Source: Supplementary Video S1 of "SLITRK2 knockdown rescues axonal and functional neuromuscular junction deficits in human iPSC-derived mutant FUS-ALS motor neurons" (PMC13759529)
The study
The authors grow spinal motor neurons from control and FUS-mutant ALS patient iPSCs, study RNA in their axons, and build a nerve-muscle co-culture on a microfluidic chip in which the muscle is also made from iPSCs.

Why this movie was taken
It is part of the basic description of the muscle cells, before the co-culture is described. Myogenic progenitors made from human iPSCs without transgenes were sorted (C-MET positive, HNK-1 negative), expanded, then switched to maturation medium with DAPT, forskolin, dexamethasone and SB43 to form multinucleated myotubes. The movie shows them at day 12 of maturation. It appears to be muscle alone, with no stimulus described; the donor line is not stated. Single panel, label-free transmitted light, greyscale, no fluorescent marker. 30 frames; the legend gives 3 frames/s, without saying whether this is recording or playback speed. No clock is printed. Scale bar 100 µm.

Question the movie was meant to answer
Do these muscle cells show functional activity in culture without stimulation, and if so, what kind and where in the field?

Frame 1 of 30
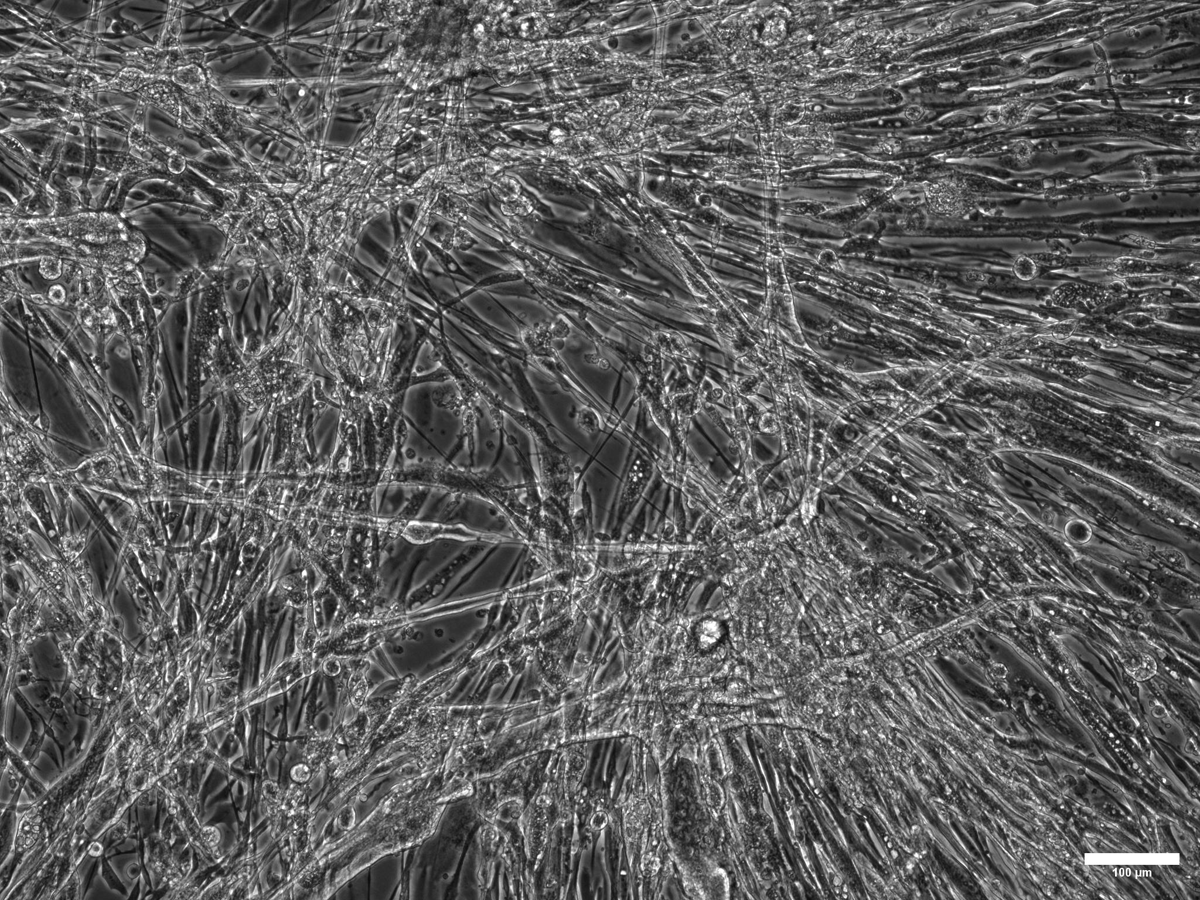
These are human skeletal myotubes, which form when iPSC-derived progenitors stop dividing, align and fuse into long syncytia. The maturation medium pushes them that way: DAPT blocks Notch and SB43 blocks TGF-β/activin signalling, both of which restrain differentiation, while forskolin raises cAMP and dexamethasone activates the glucocorticoid receptor. In mature muscle, depolarisation of the membrane is sensed by Cav1.1, which opens RyR1 on the sarcoplasmic reticulum; the released calcium frees actin for myosin, and the fibre shortens until SERCA pumps the calcium back. A nerve normally triggers this, but cultured myotubes often fire on their own. The movie asks whether these do, and which ones.

At day 12 the culture is a dense, layered mat. Many long cells run in parallel sheets, while thicker, refractile tubes cross over them and converge on a crowded junction near the centre, where a shortening fibre could drag its neighbours passively. Thinner, flatter cells line the gaps and are probably unfused progenitors or other mononucleated cells; the scattered round bodies are probably dying or detached cells. Neither sarcomere striations nor nuclei can be read reliably at this magnification, so shape supports myotube formation but not contractile maturity. One frame cannot separate resting from contracting fibres; it serves as the reference position.

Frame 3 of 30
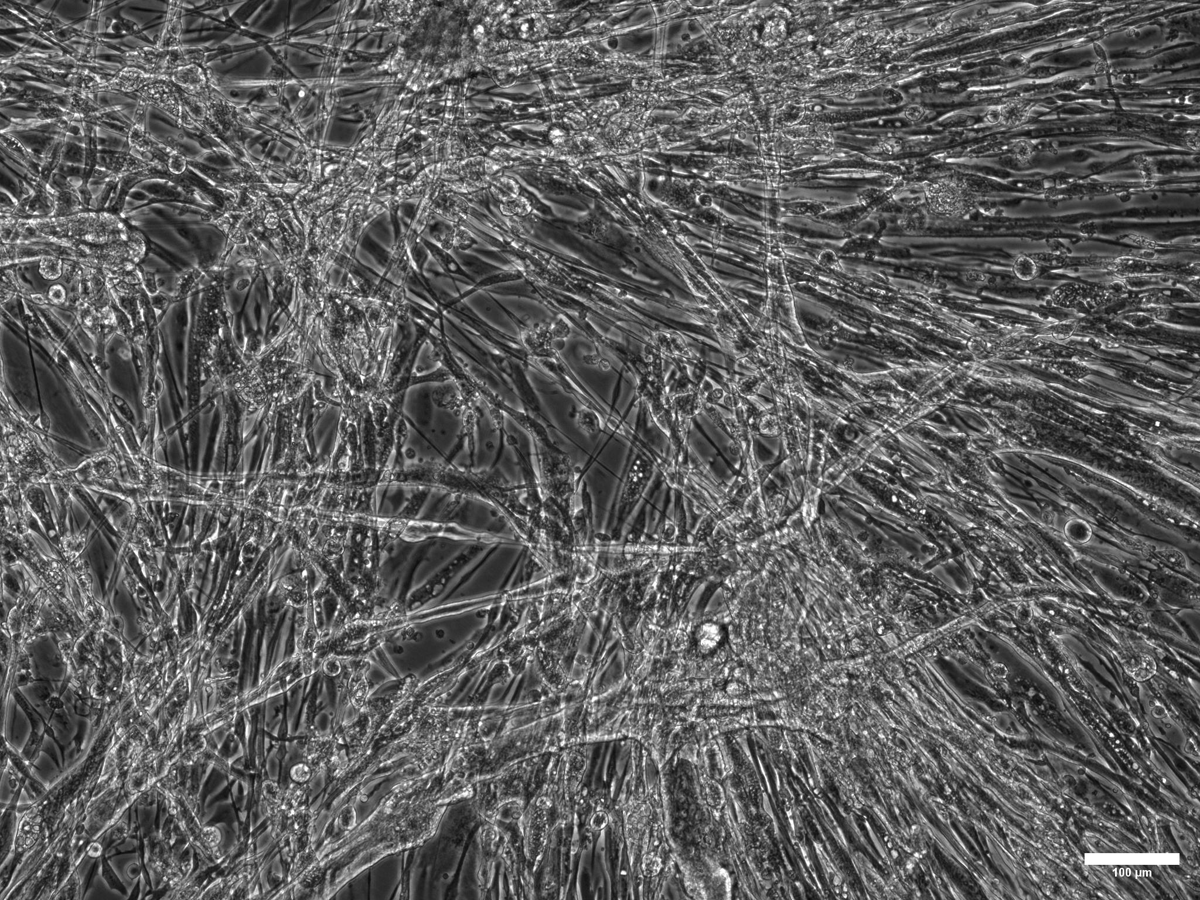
Two groups of myotubes contract within two intervals, with no stimulus described and no nerve cells apparent. At frame 2 a separate crossing of tubes, about 0.7 mm from the bright round body, is pulled by 1-2 µm. By frame 3 it has largely recovered and the central junction contracts far more strongly. The sheet carrying the round body moves 3-4 µm away from the fibre spanning the junction's upper side and toward the horizontal tubes along its lower border; under 1 µm of this began at frame 2. The outlying parallel sheets hold still, which argues against stage drift.

The tissue toward the lower border is squeezed while that next to the spanning fibre is stretched, so the active fibres probably lie near the lower border and the body is a passenger. In the thick tube leading in, the rounded swelling slims and slides outward, away from the junction, by several micrometres. Either the tube's outer segment is itself shortening or a neighbour is pulling it. Spontaneous depolarisation or calcium release is the likely trigger; recovery would confirm a twitch at the junction.

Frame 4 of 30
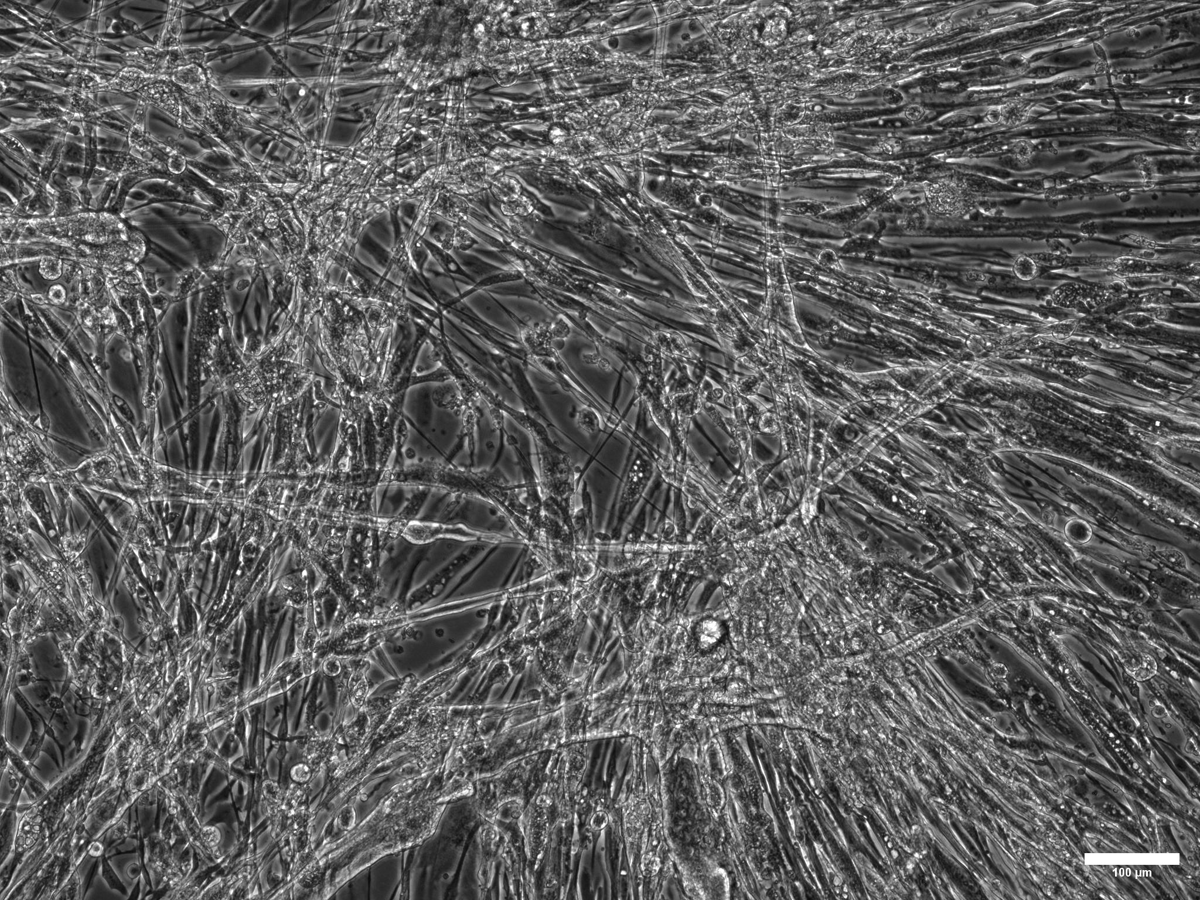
The junction's myotubes relax completely within one interval, which gives the reversal needed to read the earlier movement as a twitch rather than growth or migration. The thick tube's swelling slides back to its rounded shape with a narrow neck toward the junction. The bright round body also returns, by almost 4 µm toward the fibre spanning the upper side, to within a fraction of a micrometre of where it started, and the knot at the junction's upper right edge returns with it. All these sites reverse together, which fits one relaxation and gives no sign of a second fibre pulling the other way.

If 3 frames/s is the recording rate, the strong pull and its release took well under a second. That is compatible with one calcium transient: release from the sarcoplasmic reticulum, cross-bridge cycling, then SERCA reuptake while the stretched mat recoils. The almost exact return means that the mat behaves elastically at this strain. The outlying sheets remain quiet, so the force is local.

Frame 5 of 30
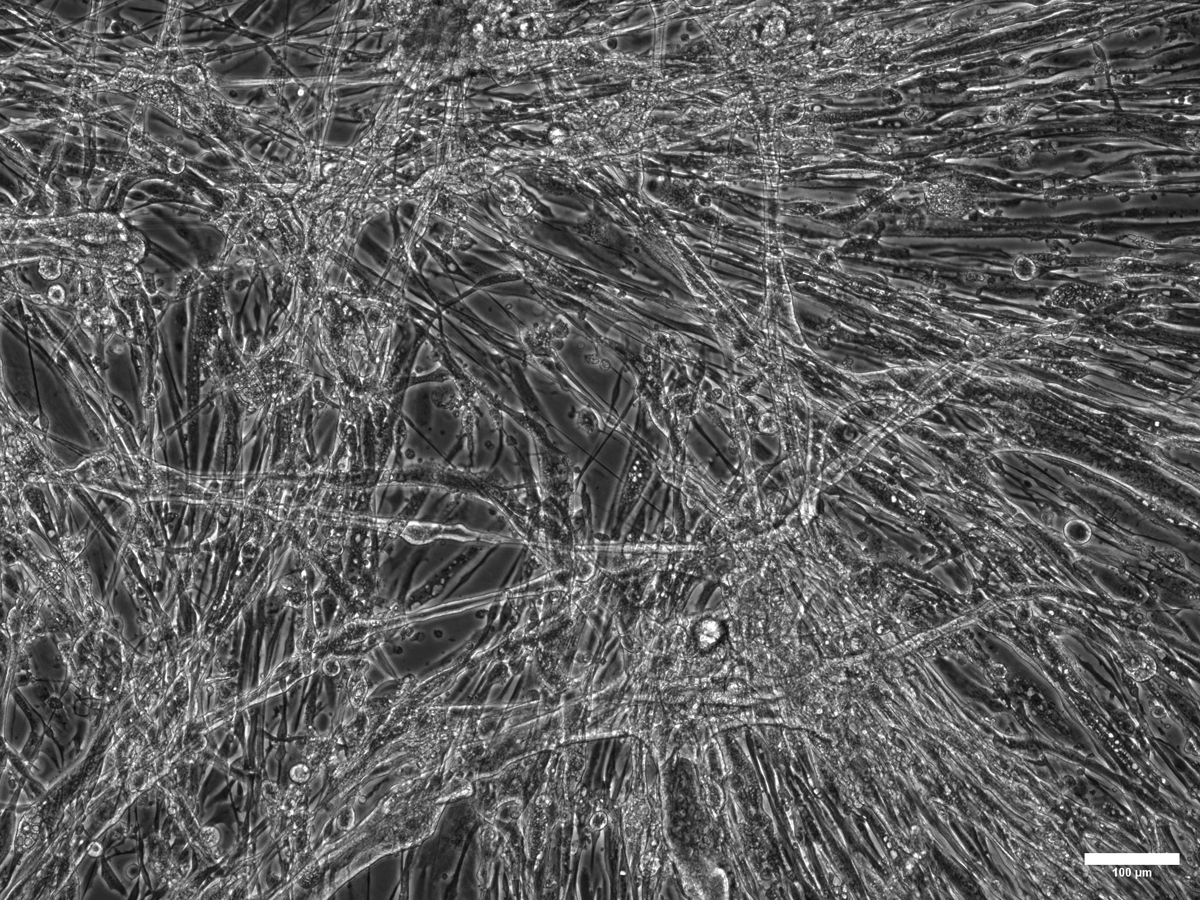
The active myotubes are now quiet. The whole field shifts together by a little under 1 µm, as a nudge to the dish or stage would move it, but no part of the junction moves relative to the quiet sheets by more than a few tenths of a micrometre. The thick tube keeps the compact swelling and narrow neck it had regained, and the bright round body stays at the resting position to which it recoiled.

A pause after the recovery shows a discrete twitch rather than a fused, continuous contraction. Because the tissue sits where it began, held tension is unlikely. The fibres responsible have probably cleared their calcium back into the sarcoplasmic reticulum, letting the cross-bridges detach while the membrane recovers its excitability. Whether the activity is rhythmic depends on whether the same junction moves again.

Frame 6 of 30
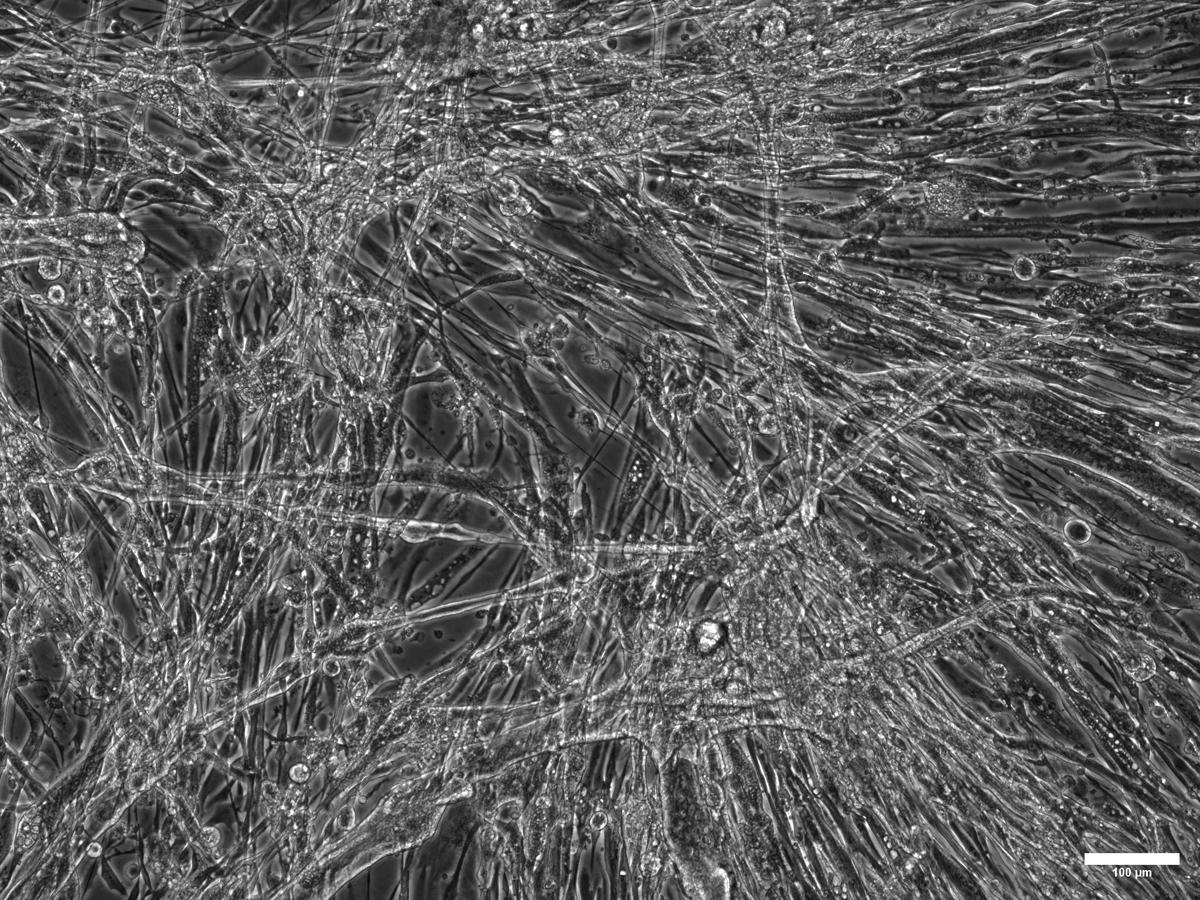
The myotubes of the central junction twitch a second time, about half as strongly as at frame 3. The bright round body is carried about 2 µm away from the fibre spanning the upper side and toward the horizontal tubes. The layers around it and the knot move the same way by 1-2 µm, and the thick tube's swelling is again slimmer and pulled slightly outward. The pattern of movement over the whole junction closely matches the first twitch, so the same fibres are probably active. The outlying sheets hold still.

The smaller size could mean that less calcium was released or fewer sarcomeres were recruited. It could equally be an ordinary brief twitch that the frame caught on its way up or down, since one frame samples the movement at a single moment. With no stimulus described, the second firing three frames after the first makes repeated spontaneous activity likely. A return at the next frame would confirm it.

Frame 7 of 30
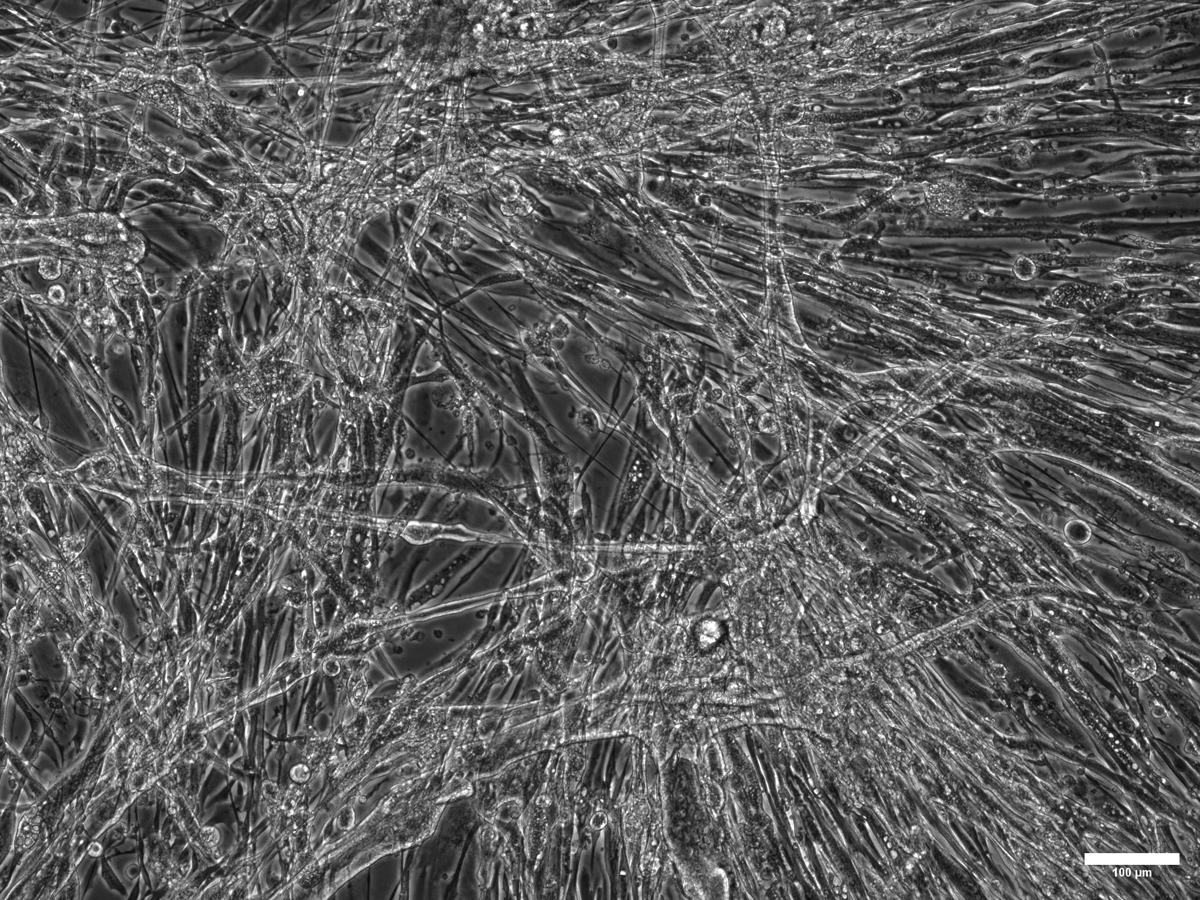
The second twitch relaxes. The bright round body moves back by about 2 µm toward the fibre spanning the upper side of the junction and reaches its resting position. The knot and the lower layers recoil with it, and the thick tube's swelling is full and rounded again. This clear reversal confirms frame 6 as a twitch, and again the whole junction recovers within one interval while the outlying sheets stay put.

The fibres have probably returned their calcium to the sarcoplasmic reticulum, as after the first twitch. Two twitches with the same pattern and the same prompt recovery show that at least one group of fibres can cycle repeatedly through activation and relaxation. They also fit a common driver, either one large branched myotube or neighbours that fire together, better than unrelated fibres acting by chance.

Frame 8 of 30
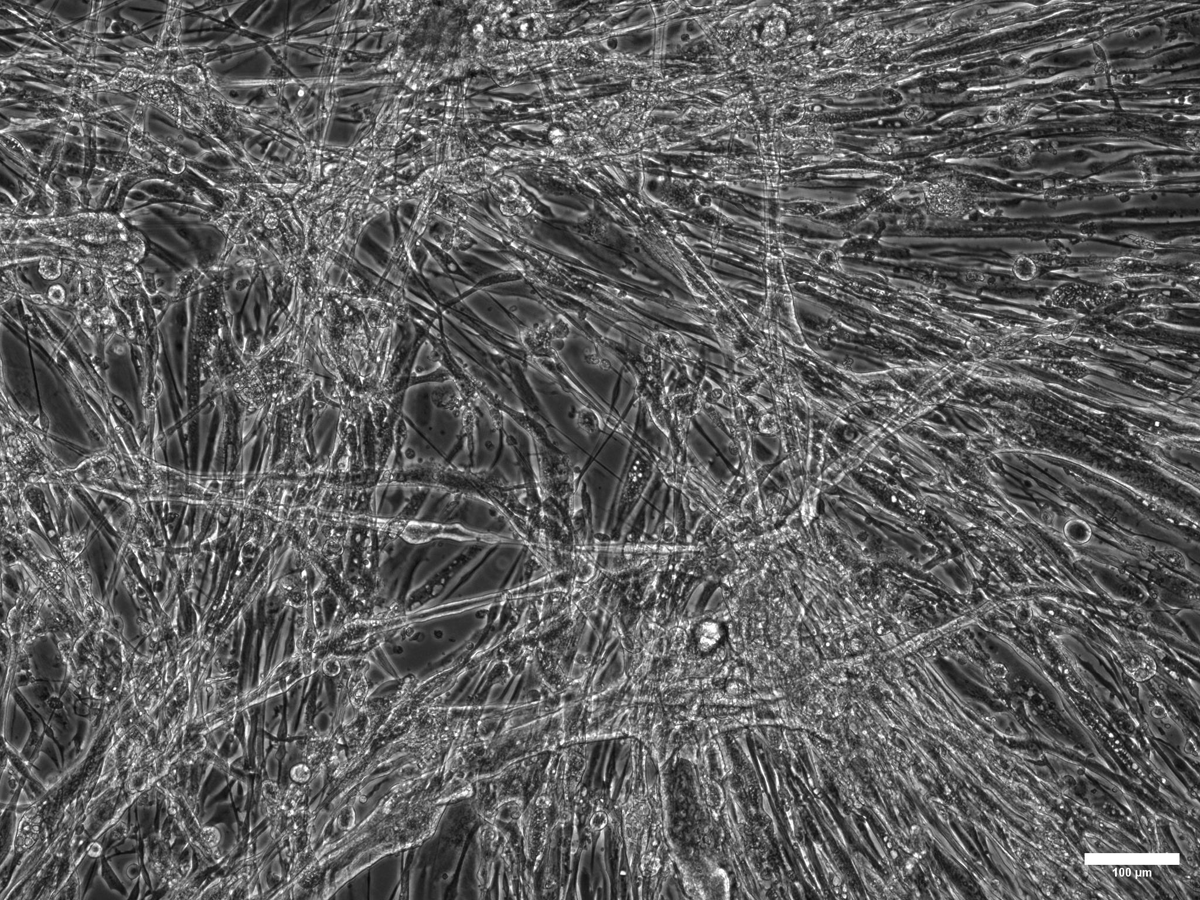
The junction's myotubes twitch a third time, only two frames after the second. The bright round body is carried nearly 2 µm away from the spanning fibre toward the horizontal tubes, the knot follows by about 1 µm, and the thick tube's swelling slims slightly. The pattern matches the two earlier twitches, so the same fibres are probably firing again, and the outlying sheets hold still.

The onsets at frames 3, 6 and 8 suggest a repeated discharge, about one twitch per second if 3 frames/s is the recording rate. The visible pull is smaller each time. Calcium stores or membrane excitability may recover incompletely between such closely spaced firings, or the frames may be catching brief twitches at progressively less favourable moments; at this sampling the two cannot be told apart. A return at the next frame would complete the cycle.

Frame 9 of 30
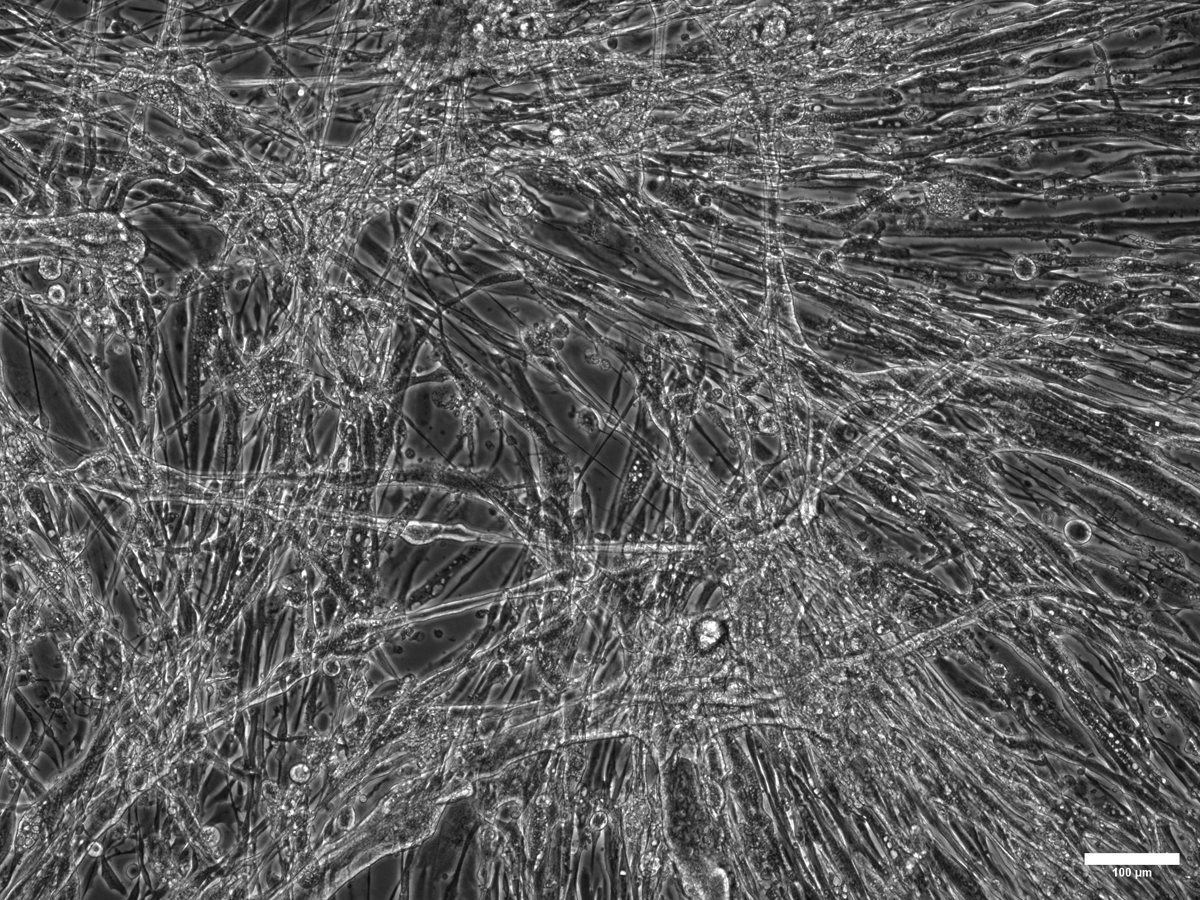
The third twitch relaxes within one interval. The bright round body recoils by nearly 2 µm toward the spanning fibre to its resting position, the knot and lower layers return with it, and the thick tube's swelling is compact again. The outlying sheets show no comparable movement.

Three twitches have now reversed fully, each with the same spatial pattern. No tension visibly builds up between them, so the fibres relax between firings rather than fusing toward tetanus. SERCA presumably clears the calcium quickly enough for the cross-bridges to detach each time. In other work, cultured rat myotubes without nerve also contract spontaneously in bursts of action potentials (PMC5095645), which fits this behaviour, although no electrical signal is recorded here.

